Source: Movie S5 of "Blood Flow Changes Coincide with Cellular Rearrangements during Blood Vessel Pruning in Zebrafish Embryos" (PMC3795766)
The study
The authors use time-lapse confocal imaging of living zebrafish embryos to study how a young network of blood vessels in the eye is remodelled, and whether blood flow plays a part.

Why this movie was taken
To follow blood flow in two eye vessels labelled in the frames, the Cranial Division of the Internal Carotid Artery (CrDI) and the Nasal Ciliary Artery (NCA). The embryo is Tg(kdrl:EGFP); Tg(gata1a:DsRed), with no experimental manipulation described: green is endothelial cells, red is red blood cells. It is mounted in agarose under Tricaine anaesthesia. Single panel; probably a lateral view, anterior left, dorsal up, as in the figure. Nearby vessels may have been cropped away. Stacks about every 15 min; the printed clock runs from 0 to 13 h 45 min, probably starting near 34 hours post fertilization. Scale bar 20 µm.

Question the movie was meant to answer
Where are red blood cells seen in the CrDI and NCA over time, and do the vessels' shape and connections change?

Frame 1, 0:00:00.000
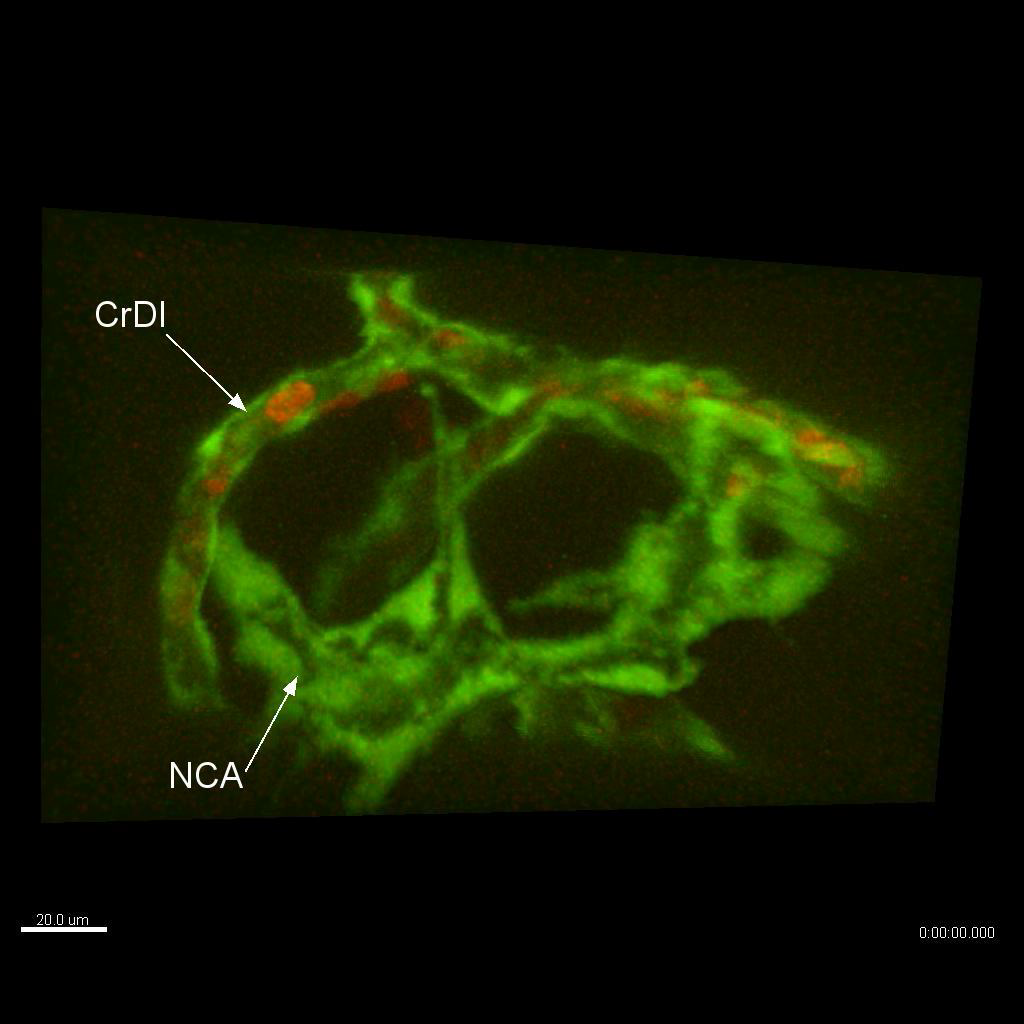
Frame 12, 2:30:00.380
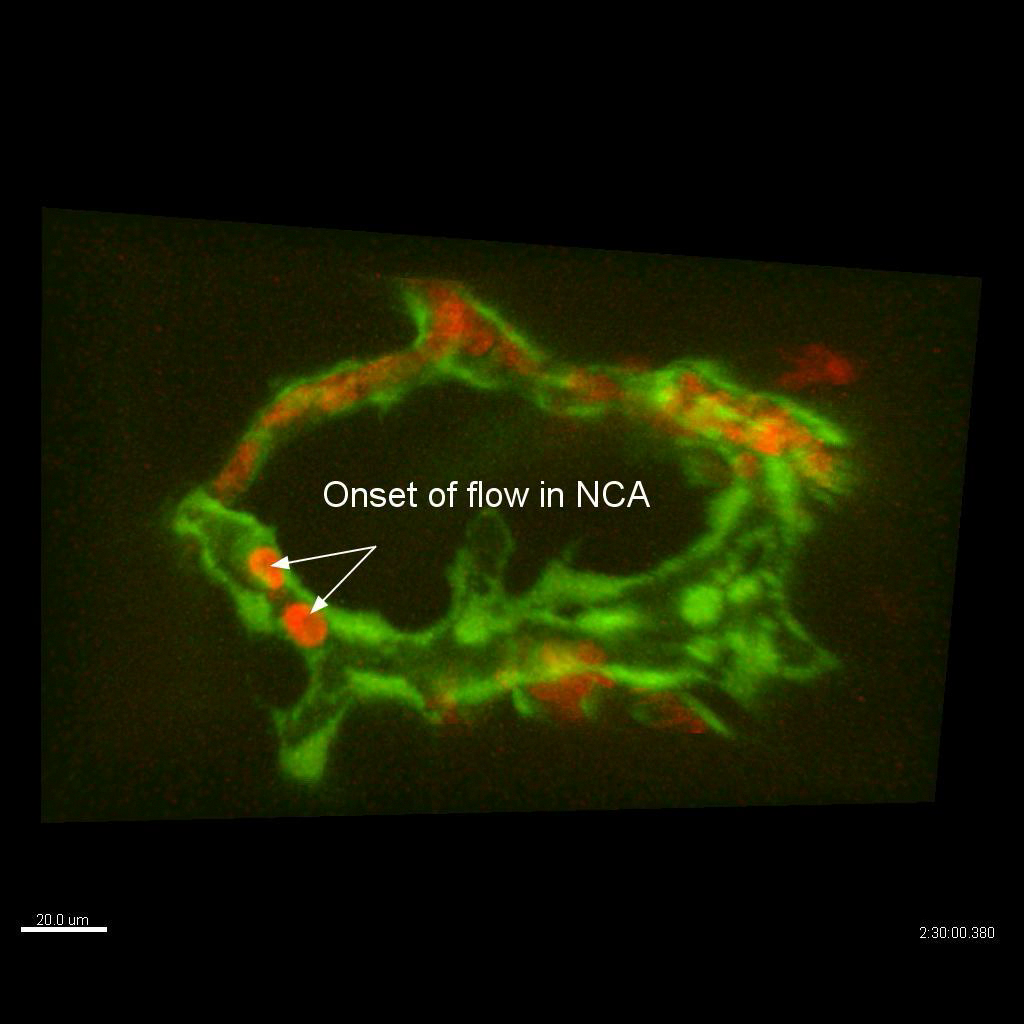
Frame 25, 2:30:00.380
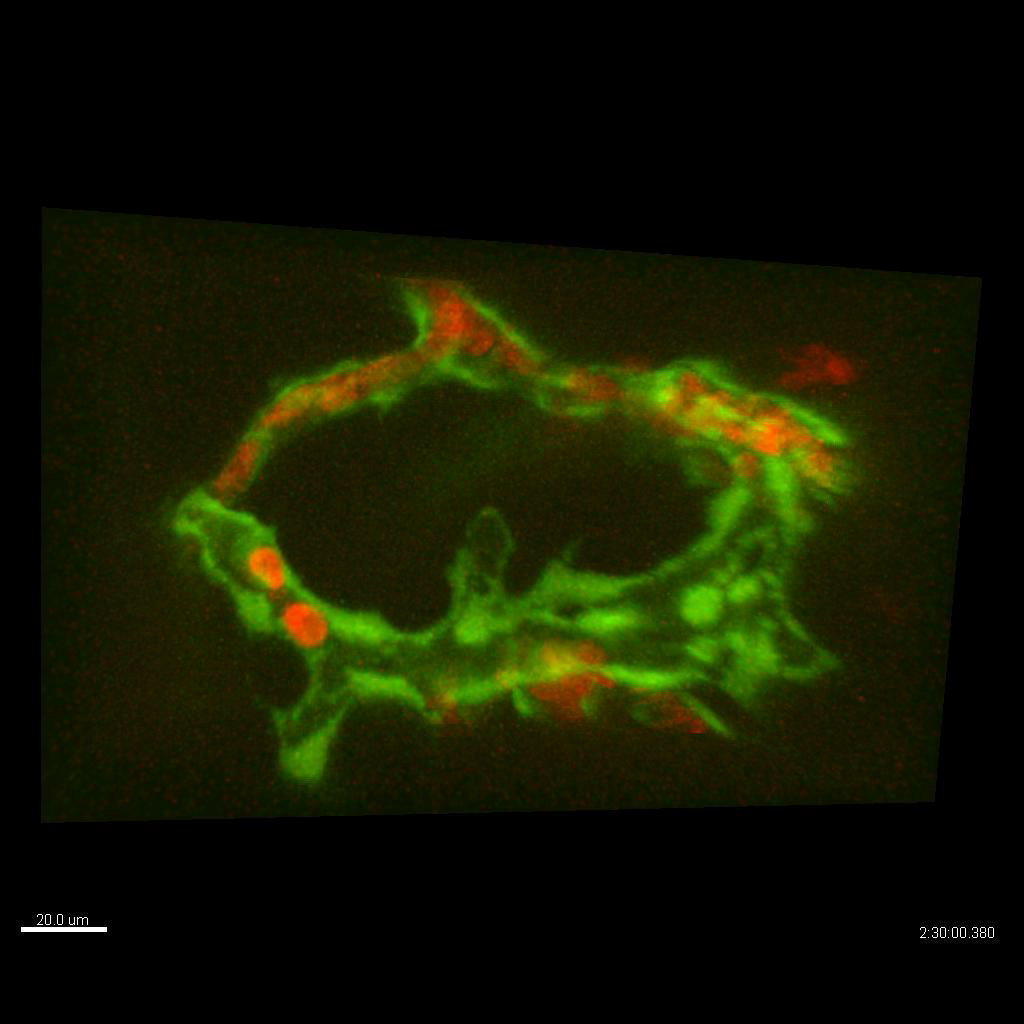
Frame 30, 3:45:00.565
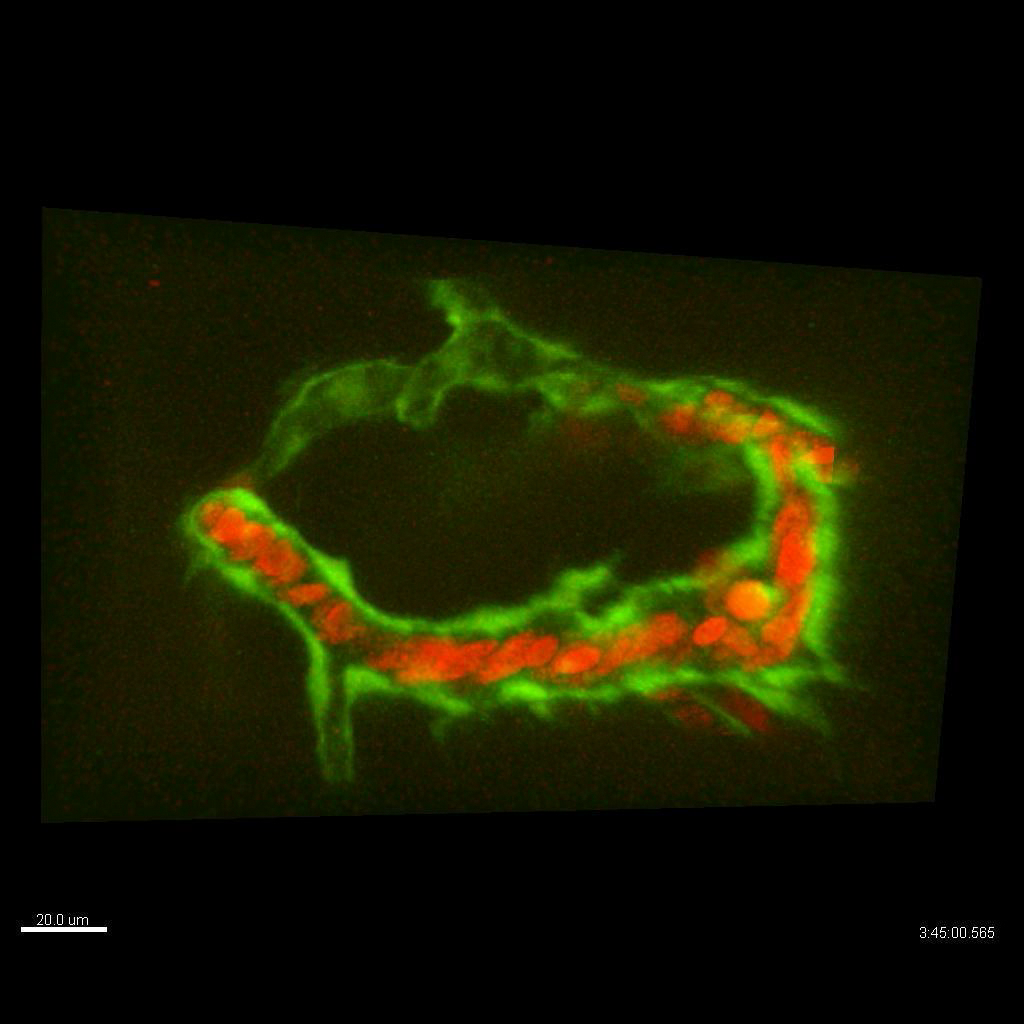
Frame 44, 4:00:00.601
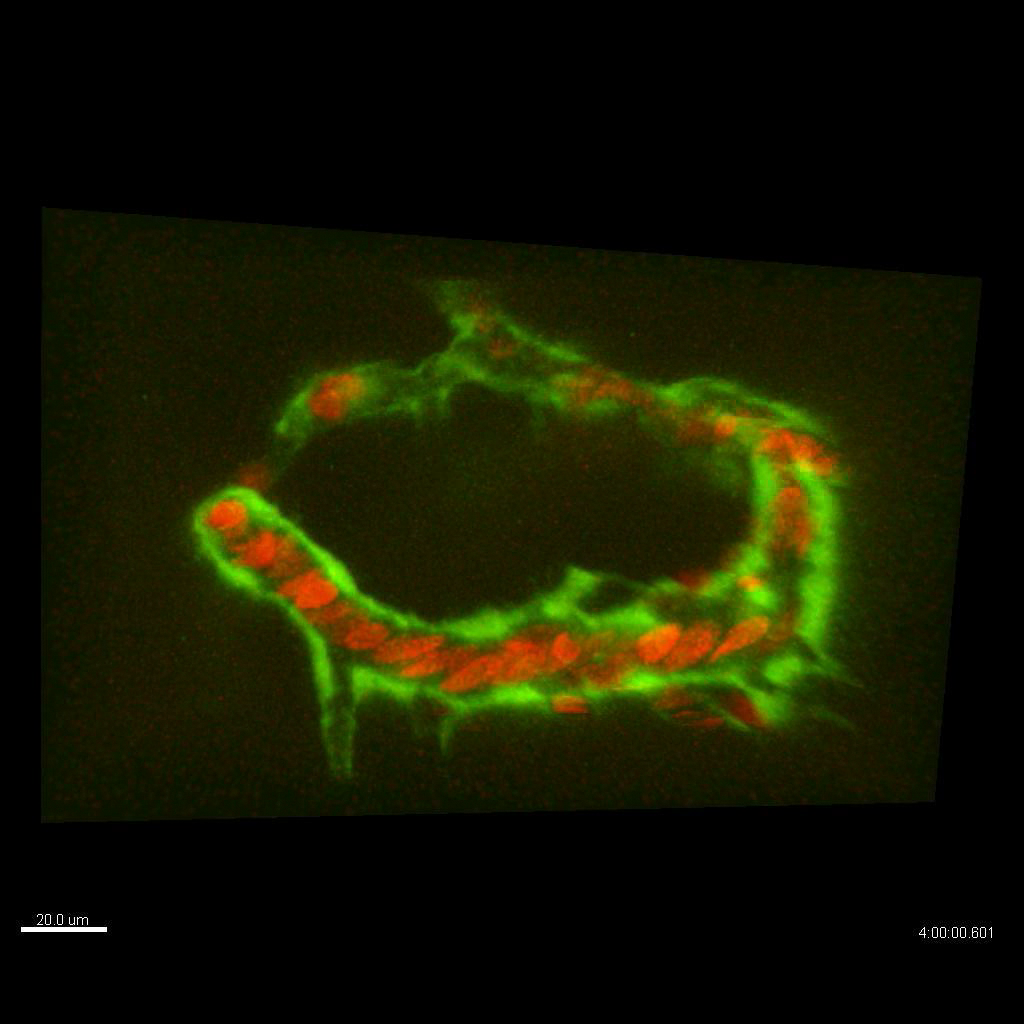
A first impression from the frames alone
Red cells may enter the posterior limb from the dorsal side before the labelled onset of NCA flow. Seen: at 1:45 a dim DsRed streak lies in a narrow EGFP-bordered strip descending from the dorsal vessels. At 2:15 DsRed patches lie between the walls of the posterior plexus. Both precede the two anterior red cells labelled as flow onset at 2:30. Inference: the outflow end may open first and be back-filled with blood, so the NCA would be pressurised from both ends before through-flow starts. That would move the start of a flow cue earlier and could supply it to the plexus without net traffic. A DsRed-bearing phagocyte or an overlying vessel could look the same in projection.

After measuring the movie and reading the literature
Early red signal mostly lies outside the artery
In one zebrafish embryo, two faint red signals near the far end of a new eye artery, which seemed to show blood backing in before flow began, are better explained by blood in a small side stub and by a red object partly outside the vessel wall.

The test that would decide this question, looking at the original optical sections, cannot be run: the movie is a rendered projection of one embryo, sampled every 15 minutes, and none of the 3 other movies opened marks red cells.

The nasal ciliary artery (NCA) grows as a sprout from the dorsal veins and then joins an artery, the CrDI, at its other end. The first reader saw red signal near the venous end at 1:45 and 2:15, before the two anterior cells labelled as flow onset at 2:30, and suggested the outlet fills first.

The red is real. After removing the part of the red channel that follows EGFP, both signals stand above noise, while brighter EGFP nearby reads near zero. What is weak is placing it inside the NCA's posterior limb.

The 1:45 signal lies in a narrow EGFP-walled stub that leaves the top of the limb and runs obliquely away from it. It is red in four stacks, 1:30 to 2:15, and faint at 2:30. It fits blood in a blind or deeper side branch. Because the branch meets the limb's mouth, the root could hold blood before onset.

The 2:15 signal occurs in one stack. Of its 3,864 red pixels, 804 (21%) lie on background-level green, including a lobe beyond the outer wall that is wholly on background. In 18 of 18 luminal components measured this share was at most 0.3%; in 9 of 9 clearly extravascular objects it was 81-100%. So the object is at least partly outside the vessel. The remaining 79% overlies EGFP and could be above, below or inside it. Whether it is a loose red cell or a phagocyte is untested.

The limb channel holds 0-8 red pixels of about 2,300 in 9 of the 10 stacks from 0:15 to 2:30; at 2:45 it holds 2,277 of 2,301, so filling is detectable. Three measurements go against my reading: 164 of 2,292 limb pixels are red at 0:00, 367 of 2,293 at 2:15 in a dim streak joined to the patch, and a dim round spot sits at the limb's mouth at 2:30, the same stack as the labelled onset.

The paper reports only that red cells entered the NCA on joining the CrDI, and its figure jumps from 34 to 38 hpf. Related papers describe the venous root and modes of joining, but in the passages read not this filling order.

Verdict: genuine signals, but early back-filling is not supported; projection overlap is the likelier account.

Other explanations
Back-filling of the limb from its dorsal outlet before through-flow (about 12%): for - the stub meets the limb's mouth, red at the root at 0:00, a dim limb streak at 2:15, a round spot at the mouth at 2:30; against - the limb channel has 0-8 red px of about 2300 in 9 of the 10 stacks from 0:15 to 2:30, and the 2:15 streak is contiguous with the partly extravascular patch.
Anterior-to-posterior passage missed by sampling (about 10%): for - 15-min stacks miss fast, sparse cells; against - no red seen in the anterior NCA before 2:30.
EGFP bleed-through: rejected; brighter EGFP nearby reads about 0.
Blur from the overlying dorsal vessel: possible for the 2:30 mouth spot; unlikely for the 2:15 patch, which is separated from it by non-red pixels.

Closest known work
Nearest: PMC3795766 (source, opened): red cells enter the NCA once it joins the CrDI; the outlet end is not considered.
PMC4406013 (opened): the NRV (apparently the same vessel as the NCA) arises from the dorsal PMBC and joins the CrDI; blood enters by the NRV. Same: a sprout rooted at the dorsal vein. Different: passages read do not describe red cells entering from the root.
PMC5405983 (opened): the NCA sprouts from the dorsal ciliary vein, then joins the CrDI; no red-cell filling order in the passages read.
PMC8977097 (opened): summarises flow-dependent (type I) and flow-independent (type II) anastomosis, citing Lenard 2013 and Gebala 2016, which I did not open. A blood-filled sprout base before through-flow would be ordinary under type I (inference).
PMC3419171 (opened): bidirectional flow in 2-dpf midbrain vessels before pruning; other vessels.
PMC4401649 (opened): anastomosis and pruning in the subintestinal plexus; no match in the passages read.
Left as new: nothing established; only an untested possibility that the NCA's venous root holds blood before the arterial end opens.

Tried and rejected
Not runnable: the deciding tests - original optical sections (inside or outside the lumen) and fast single-plane imaging or a plasma tracer (direction) - cannot be done on a rendered projection. Run: bleed-through unmixing with a bright-EGFP control; duplicate frames (12-25 and 31-43 are annotation freezes); green haze against background; inside/outside pixel test with 18 luminal and 9 extravascular controls, and drift-corrected ROIs with positive controls. Drift correction revealed limb-root red in frame 1 that the fixed polygons had missed. Luminal controls are brighter than the patch, and a faintly green vessel could mimic 'outside'. A search for gata1:DsRed-positive phagocytes found no direct precedent, so cell identity stays open.

